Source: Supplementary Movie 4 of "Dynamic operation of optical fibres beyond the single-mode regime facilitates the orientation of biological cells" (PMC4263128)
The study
The authors send shaped laser beams through optical fibres that carry only a few light modes, using a spatial light modulator to set the pattern entering the fibre, and test the output beams on living cells in a two-fibre laser trap.

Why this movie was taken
It is a test on a roughly spherical cell with typical internal structure, a live human leukaemia cell (HL60/S4, untreated); a red blood cell was the other test object. Two facing fibres, to the left and right outside the field of view, hold the cell between 1,072 nm beams. One beam is round (near-Gaussian); the other has two lobes (LP11 mode), and the orientation of its lobes about the fibre axis is changed during the movie. The fibre axis is perpendicular to the imaging axis. Single greyscale panel, no fluorescent marker; it looks like transmitted light, but the contrast method is not stated. Frame interval and movie scale are not given, and no clock or scale bar is visible in the frames supplied.

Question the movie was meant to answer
What, if anything, happens to the position, shape, orientation and visible internal features of the trapped cell while the two-lobed beam's orientation is changed?

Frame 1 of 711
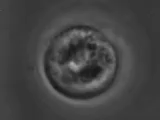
The system is a single live HL60/S4 cell, a human promyelocytic leukaemia line that grows in suspension, held without contact between two facing laser beams. In such cells generally, an actin cortex under tension keeps the unattached body rounded, while a large nucleus, not lobed in undifferentiated HL60/S4 cells (PMC13160171), and a granule-bearing cytoplasm make the interior optically uneven. Because the cell refracts more than its medium, the beams draw it onto the fibre axis and their opposing pushes balance along it. A round beam gives little preferred orientation about that axis, but the two-lobed beam does. If the cell's uneven interior or imperfect roundness lets it align with the lobes, turning them should apply a torque. A roll about the fibre axis would carry internal features across the cell perpendicular to that axis and through focus, with little change in outline; deformation would alter the outline itself.

For now the cell is intact and nearly spherical, with a smooth margin, a slight shoulder on one side and no evident blebs. Its interior is clearly asymmetric: dark patches flank a compact bright body near the centre, and fine granular material lies beneath the margin. These are probably nuclear regions and organelles, but without a marker I cannot assign them. They will serve as landmarks; one frame cannot show motion.

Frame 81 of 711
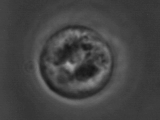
The trap holds the cell's orientation nearly steady until close to the end of this interval. The cell shifts by about 5% of its diameter along the fibre axis in the first few frames, but a background speck shifts the same way by nearly as much, so this is probably movement of the field and not a new balance between the beams. After that the cell only wavers by a few percent along the axis and stays at the same height across it, which fits firm sideways trapping. Its outline keeps the same width and height, giving no sign of measurable stretching.

The bright body and flanking dark patches keep nearly the same arrangement, so no large roll has occurred. Late in the interval, though, the lower dark patch becomes more compact, the small upper patch changes shape, and a rounded grey region becomes clearer beside the bright body. Such linked changes without deformation could mark the start of a slight roll carrying structures through focus. A small shift in depth could look similar, and internal rearrangement is less likely because so many regions change together. Beam orientation is not visible here, so I cannot yet link this to the lobes.

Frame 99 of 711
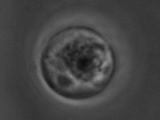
The whole cell is probably rolling about the fibre axis and then settling in a new orientation, which strengthens the earlier hint of a roll. The large lower dark patch travels across that axis to near the cell's centre and becomes compact, while the rounded grey region shifts slightly the opposite way and sharpens. Opposite motions fit structures on the near and far sides of one turning body, and are harder to explain by refocusing alone. The elongated upper patch gives way to a granular field, and the bright body fades into a narrow band, so it may have been light passing between structures rather than a discrete organelle.

Change is modest at first, fastest mid-interval, then nearly stops, as expected if optical torque works against viscous drag until the cell realigns. The outline keeps its size, with only a slight drift along the fibre axis, so the cortex shows no measurable stretching. Turning of the lobes is the likely cause, but the beam itself is not visible.

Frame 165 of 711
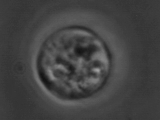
The cell keeps rolling about the fibre axis in steps, bringing a new face into focus. Quick turns near frames 111, 129 and 149, and another starting as the interval ends, are separated by near-holds in which the landmarks keep their places. The central dark mass seems to move across the axis towards the upper margin, continuing its earlier direction, though it changes shape so much during the turns that its identity is only probable. The rounded grey region fades as it leaves focus, and curved bright and dark structures emerge in the lower half.

Turns spaced by nearly equal numbers of frames fit a cell re-aligning as the lobes are turned in regular steps, against viscous drag, better than an uneven orientation preference in the cell, although the beam is not visible. The earlier settling now looks like one of these pauses.

The cell's overall size hardly changes, so the cortex is not measurably stretched. Slight new flattening of the lower margin probably shows pre-existing irregularity turned into profile. In the last few frames the cell jumps about 6% of its diameter along the axis while the nearest background speck shifts little, so this is a real axial displacement, separate from the roll; its cause is not shown.

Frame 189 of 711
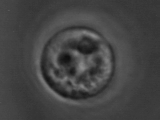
The cell continues its stepwise roll about the fibre axis, again bringing a different section into focus. A moderate turn early on gives way to a near-hold, in which the main landmarks keep their places, followed by a faster turn late in the interval. In that last turn the curved dark structure seems to resolve into two compact dark bodies that shift towards the upper margin, the same direction as before. The upper mass becomes a rounded body with a dark rim, while the bright spot on the opposite side fades out of focus. These rounded bodies could be nucleoli or other parts of the nucleus, but nothing here identifies them.

The flattened lower margin rounds out again while the cell's width and height stay nearly the same, supporting the earlier reading of a fixed irregularity turning through profile rather than stretching. The cell drifts about 5% of its diameter along the fibre axis, but background specks and shading move together about four times as far the same way. The view itself is therefore moving, and the cell's place in it cannot show how the beams are balanced. Another turn-and-hold cycle fits stepwise lobe turning, though the beam remains unseen.

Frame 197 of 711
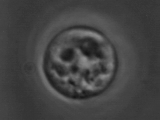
The cell continues the turn that began late in the last interval, without reversing or pausing. Across its mid-face, the two compact dark bodies, the bright central area and the dark patch beside the lower body all move towards the upper margin by roughly 4-5% of the cell's diameter. The outline stays level, so these structures move with a turning cell rather than with whole-cell displacement. Features close to the upper and lower margins shift less, as expected on a roll, where motion there is mostly in depth. The compact bodies keep their spacing, which argues against independent organelle transport.

The upper body loses its dark rim and seems to merge with a patch rising towards it, so that rim probably reflected focus or overlap rather than a discrete organelle. Fine structure sharpens in the lower half.

The cell also drifts about 4% of its diameter along the fibre axis, mostly early, without measurable stretching. Continued lobe turning, or relaxation towards a preferred orientation, could drive this small roll.

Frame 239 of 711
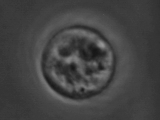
The cell completes its turn and settles into a near-hold, probably because optical torque and viscous drag have brought it to a new alignment. The two compact dark bodies rise towards the upper margin together by about 3% of the cell's diameter. Most of that comes early, followed by a slow creep and almost no change at the end. A small dark granule comes into focus inside the lower margin and edges inward, as a structure carried round by a roll in this direction should.

The large upper mass does not follow. Its visible edge moves slightly towards mid-cell, the lower-half detail blurs, and a bright spot appears beside it near the margin. It may extend to the far side, which moves the opposite way, though a small focus shift could contribute.

The outline keeps its size and roundness. The cell wavers by a few percent along the fibre axis within the view, but the background speck and shading sweep at least 40% of a cell diameter past it. Shading would not be carried by flowing medium, so the view is probably following a cell that travels along the axis while its orientation settles.

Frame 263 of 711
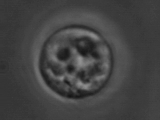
The cell now rolls back the other way about the fibre axis, slowly almost from the start of the interval and quickly from about frame 257. Faces shown between frames 197 and 239 return in reverse order. The two compact dark bodies shift towards the lower margin by roughly 3-4% of the cell's diameter. The small granule slides outward and is lost at that margin, reversing its earlier inward path. The large upper mass again moves opposite to them, its lower edge retreating towards the upper margin, which supports the idea that it lies on the other side of the turning body. Refocusing could sharpen the left upper body and reveal the pale centre in the mass, but would not readily produce these opposed shifts.

A reversed turn of the lobes could drive this, as could relaxation to another preferred orientation; the beam remains unseen. The outline stays round and unstretched. The cell drifts about 3% along the fibre axis in the view, but the background moves several times further the opposite way, so the cell's position relative to its surroundings is changing too, back along its last path.

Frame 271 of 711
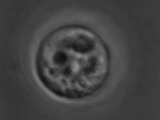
The cell keeps rolling in the reversed direction about the fibre axis, so the last turn was the start of a sustained reversal rather than a brief wobble. The larger compact body moves towards the lower margin by a further 5-6% of the cell's diameter, and the smaller one by less. Meanwhile the upper mass retreats towards the upper margin, its pale centre fades, and it spreads into a band along the axis. A dark slit in the lower half also rises slightly before blurring, so more structures now show the opposed motion of two sides of one turning body. The compact bodies draw a little closer together, as expected if they lie at different depths.

The larger body moves at an almost constant rate throughout, so the cell is not yet settling at a new alignment; it is retracing without pause faces it showed between frames 189 and 197. The outline stays round and unstretched. The cell drifts about 4% along the axis in the view while the background speck moves about 17% the opposite way, so the cell is also travelling along the axis relative to its surroundings.

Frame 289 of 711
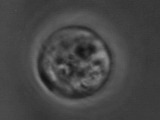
The cell continues its reversed roll without stopping, speeding up through most of the interval and still turning as it ends. It shows in reverse order the faces it passed between frames 189 and about 150, but in far fewer frames than the outward turn took and without that turn's holds. The two compact bodies shift slightly further towards the lower margin and join into a curved dark band, which later breaks up. They may therefore be parts of one curved structure, such as the edge of the nucleus, rather than separate bodies like nucleoli, although overlap in projection could look similar.

The upper mass no longer retreats. Its lower edge advances towards mid-cell by roughly 6-8% of the cell's diameter, and the mass condenses into a two-lobed body. It has probably been carried over the upper side onto the face moving with the compact bodies, as a sustained roll predicts. Its changing shape leaves this uncertain. A bright spot appears and fades near the end of the cell on the fibre axis, probably light focused by structures passing through.

The outline changes by only a percent or two, so reorientation still explains this better than stretching. The cell drifts about 2% along the axis in the view while the background moves about 40% of its diameter the same way, so the view is not a fixed reference.

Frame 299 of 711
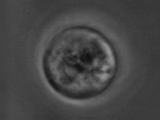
The cell carries on with its reversed roll about the fibre axis and then nearly settles. It turns quickly until the last few frames, bringing the central dark band towards the lower margin by roughly 6% of the cell's diameter, and the interior barely changes at the end. This again fits optical torque moving the cell against viscous drag to a new alignment, though the beam remains unseen.

The two-lobed upper mass first opens into a rounded body with a pale centre, then gives way to a compact dark core nearer mid-cell. If the core is the same structure, its advance supports the idea that the mass now lies on the face moving with the band; it could instead be only the ring's lower rim. A small spot near one axial end edges the opposite way before blurring, probably on the other face. The section reached closely resembles the one seen near frame 121, so the cell is going back over its path.

The outline is not measurably stretched. The cell shifts about 8% along the axis in the view, mostly late, while background specks move about 16% the same way, so this shift cannot be read as a change in the balance of the beams.

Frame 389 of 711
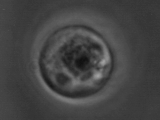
The cell eases a little further in the reversed direction about the fibre axis in small steps until about frame 325, then holds with only slight creep until about 387, when another quick turn begins. The dark core moves towards the lower margin by roughly 7% of the cell's diameter, while a bright spot near one axial end climbs by about 6%. These opposed motions support one turning body over simple refocusing. A rounded dark body emerges near the lower margin early on and then barely moves, as expected where motion is mostly in depth; an oval body sharpens beside it at the end.

A broad granular region with a clear oblique edge now surrounds the core. It resembles a nucleus with a nucleolus, but without a marker that is a guess. The same region appeared near frame 99.

The outline stays unstretched. The cell drifts about 6% along the axis in the view, half of it in one jump just as the last turn begins, while the background creeps about 30% the same way. The background shading moves with the specks, so this is the view shifting and not medium flowing past the cell. The beam remains unseen.

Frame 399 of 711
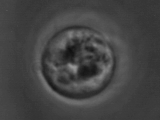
The cell makes a brisk further roll in the same direction about the fibre axis, and the roll slows towards a hold. The dark core moves towards the lower margin by about 10% of the cell's diameter, quickest early on and only slightly at the end, as expected if a torque turns the cell against viscous drag until it nears alignment. A dark mass on the other side of mid-cell condenses and seems to edge the opposite way, though its changing shape makes that less certain. The rounded body near the lower margin mostly stays put and fades, fitting motion in depth there.

The broad granular region loses its oblique edge and breaks up, while the core widens into a lobed body. This weakens my nucleus-with-nucleolus guess; overlap of structures at different depths is as likely.

The outline keeps its size and roundness, so nothing suggests stretching. The cell drifts 3–4% along the axis, but background specks shift about as much, so field movement could explain it here. The beam remains unseen.

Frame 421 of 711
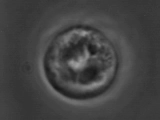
The cell rolls a little further in the same direction about the fibre axis: a slow start, a quicker turn mid-interval, a slackening, then renewed change at the end. The dark core moves about 4% of the cell's diameter towards the lower margin and dims as it leaves focus. Two small dark bodies in the upper half shift slightly the other way before merging into one, so overlap in depth, rather than fusion, probably joins them. The bright patch spreads obliquely into a band beside them, probably light passing between structures as they realign. Refocusing may contribute to the dimming, but explains the opposed shifts less well.

The cell stays round and unstretched. It drifts about 3–4% along the axis, almost all at the end, while a nearby background speck moves the opposite way. This drift is therefore not field movement, and a changed balance between the beams is plausible. The beam remains unseen.

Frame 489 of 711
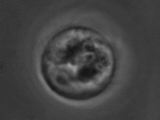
The cell stops advancing and eases back about the fibre axis, showing again in reverse order faces it passed between frames 399 and 421. After a near-hold to about frame 447, a first quick step returns it to a face like that of frame 409 and brings an oval body with a pale surround into view near the lower margin. A long hold with slow creep follows, then a second, smaller change from about frame 477 reveals a small pale-rimmed body beside the centre and leaves a face like that of frame 405.

The bright patch, which had spread obliquely during the forward roll, shrinks again and moves towards the lower margin by about 6% of the cell's diameter. The merged upper dark pair separates once more, and the dark core darkens as it comes back into focus with little displacement. Several landmarks undoing their last changes together fit a small reversal better than refocusing. A slight turn back of the lobes or slow relaxation to a preferred orientation could drive it; the beam remains unseen.

The outline keeps its size, so there is still no sign of stretching. The cell drifts about 4% along the axis in the view, while the background speck and shading sweep more than a third of its diameter the same way by about frame 449. The view is moving, so the cell's axial travel cannot be read from its place in the frame.

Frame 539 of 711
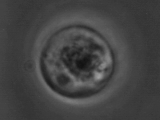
The cell holds its orientation, then quickly rolls further back about the fibre axis towards the face it showed around frame 389. Until about frame 519 its landmarks barely move. In the late turn, the dark core rises towards the upper margin by about 12-13% of the cell's diameter relative to the outline, while the bright patch first edges the other way. The core's rise nearly cancels its earlier descent, and the broad granular region with an oblique edge reappears around it, with the rounded dark body near the lower margin. The turn is still running as the interval ends.

This continues the slight back-turn seen before, now much faster. The granular region's return restores some weight to the nucleus guess, since its breakup reflected orientation. A reversed turn of the unseen lobes is the likely cause; refocusing alone fits poorly.

The cell's size is nearly unchanged, so again there is no measurable stretching, and its upper shoulder rounds out as it turns. Background specks and shading travel together more than a third of a diameter along the axis while the cell barely shifts in the view. Shading cannot be carried by flow, so the view is probably following a cell that moves along the axis.

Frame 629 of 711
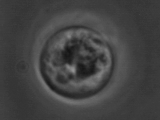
The cell first continues the back-turn to about frame 557, then reverses and rolls forward again about the fibre axis through a familiar series of faces. The quick back-turn carries the dark core towards the upper margin by about 15% of the cell's diameter, where it appears as the two-lobed body noted around frame 289. After a near-hold, the core returns to mid-cell and holds again. The oblique-edged granular region and the rounded body near the lower margin then reappear. A final brisk turn moves the core down by roughly another 15% and widens it, while a second dark mass condenses across mid-cell, much as around frame 399.

This replay in the same order strongly favours a roll with the interior's arrangement preserved over internal reorganisation or simple refocusing. Stepwise reversal fits repositioned lobes, though the beam remains unseen.

The outline shows no measurable stretching. Background specks and shading move together about 25% of the cell's diameter along the axis and mostly return while the cell barely shifts in the view, so the cell's position relative to its surroundings goes out and back as well; this is not flow of the medium.

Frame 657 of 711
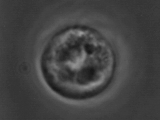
The cell rolls further in the forward direction about the fibre axis, replaying the faces seen between about frames 399 and 421. The dark core moves towards the lower margin by roughly 6–8% of the cell's diameter and dims. Meanwhile the bright patch spreads into a curved oblique band, and two small dark bodies in the upper half blend into one. That pair blended the same way on the earlier pass yet was separate again in between, which supports overlap in depth over fusion and shows that the interior keeps its arrangement.

Most change comes early, then a near-hold, then a small renewed turn. This again fits stepwise realignment against viscous drag, with turning of the unseen lobes the probable drive. Small granules sharpen near one axial end as that section enters focus.

The cell's overall size is unchanged, so there is no measurable stretching. It shifts about 2% along the axis early on, but a background speck shifts similarly, so field movement could explain this.

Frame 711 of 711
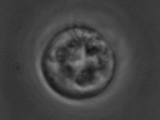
The cell rolls slowly a little further in the forward direction about the fibre axis and ends in an orientation it has not shown before in this movie. It starts from a face like that of frame 421 and becomes steadily less like it, by a gentle creep with slight quickenings rather than a quick turn. The upper dark body widens as it blends with a neighbour, the bright band narrows into a thin upright arm, and the lower dark body gains a sharper, obliquely bounded edge. A small pale-rimmed body appears beside the centre and then fades.

The lower dark body shifts about 4% of the cell's diameter towards the lower margin, the direction of the preceding turn. Other shifts are smaller and not clearly opposed, so refocusing may contribute. Slow turning without a clear stop could mean that the lobes are still being turned or that the cell is settling slowly against viscous drag; the beam remains unseen.

The outline keeps its size and roundness, while a background speck moves about 10% along the axis and the cell barely shifts in the view. Across the movie, repeated faces and reversals with a preserved interior favour whole-cell reorientation, not stretching; the lobes remain the probable, unseen drive.

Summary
The two facing beams hold this suspended HL60/S4 cell on the fibre axis. Its uneven interior or slightly irregular surface probably gives the two-lobed beam something to turn, against viscous drag. The cell keeps its orientation until about frame 77, then rolls about the fibre axis in turn-and-hold steps, with quick turns roughly every 19 frames at first, carrying structures towards the upper margin until about frame 239. It then turns back, fast from about 257, passing the same faces in reverse order and in fewer frames. It holds from about 300 to 387, turns quickly again and regains its starting face by about frames 405-413. It goes slightly past it by 421, then eases back a little by 489. A fast turn towards the upper margin from about 525 to 557 takes it only part of the way round. By about frame 629 it has come forward again, and from 657 it creeps on to a face not seen before. The movie shows no full turn: faces return only when the cell goes back. Throughout, the cell remains trapped, smooth and unblebbed, and its interior turns essentially as one body.

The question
The movie answers this partly. It clearly shows orientation changing while size does not. Internal features cross the cell perpendicular to the fibre axis, sometimes in opposite directions on two faces (99, 263, 271), and earlier faces return (1 and 409; 121 and 299; 389, 539 and 621). The mean radius stays within about 1%. The ratio of width to height varies only between about 1.01 and 1.04 and repeats with the face shown, as expected of a fixed, slightly unround body, so stretching is not supported. Refocusing alone cannot explain the opposed shifts.

Position is less certain than it looks. Within the view the cell strays by a few percent of its diameter, up to about 13% in all. However, background specks and shading move together along the axis by up to about three quarters of a cell diameter. The view has probably been kept on a cell that travels along the axis. In this study's red-cell movie the background is fixed and the cell itself moves about 11 µm along the axis. A changing balance between the beams could cause such travel, but neither movie shows it.

The movie does not show the lobes, so it cannot prove that they drive each step or give the ratio of beam angle to cell angle. With no time scale, it gives no speed.

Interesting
The dark core keeps its place relative to its neighbours across reversals (389, 539, 629). It could be a nucleolus or another dense part of the nucleus; nucleoli refract more than the rest of the nucleus in HeLa cells (PMC6679011), and undifferentiated HL60/S4 nuclei are not lobed (PMC13160171). The nucleus may thus be an optical handle. Confidence is high that the core persists, low on identity. Live DNA and nucleolar stains during rotation would test this, as would comparing cells differentiated to have lobed nuclei.

Frames 1 and 489 differ slightly. An oval body with a pale surround and a pale-rimmed body beside the centre are clearer at 489. Frame 489 is turned a little away from the starting angle, and both bodies are seen again at about frame 635, when the cell regains that same angle. They are therefore probably lasting structures revealed by orientation, and not newly formed vesicles or vacuoles, although slow change since frame 1 is not excluded. Membrane dyes and repeated returns to one measured angle would test this.

The upper shoulder is present at 1, absent at 197 and back at 489. It is probably a stable surface irregularity, perhaps a local cortical specialisation. Confidence is moderate that it is fixed, low on its cause. Live actin or myosin labelling, and mild actin disruption, would test it.

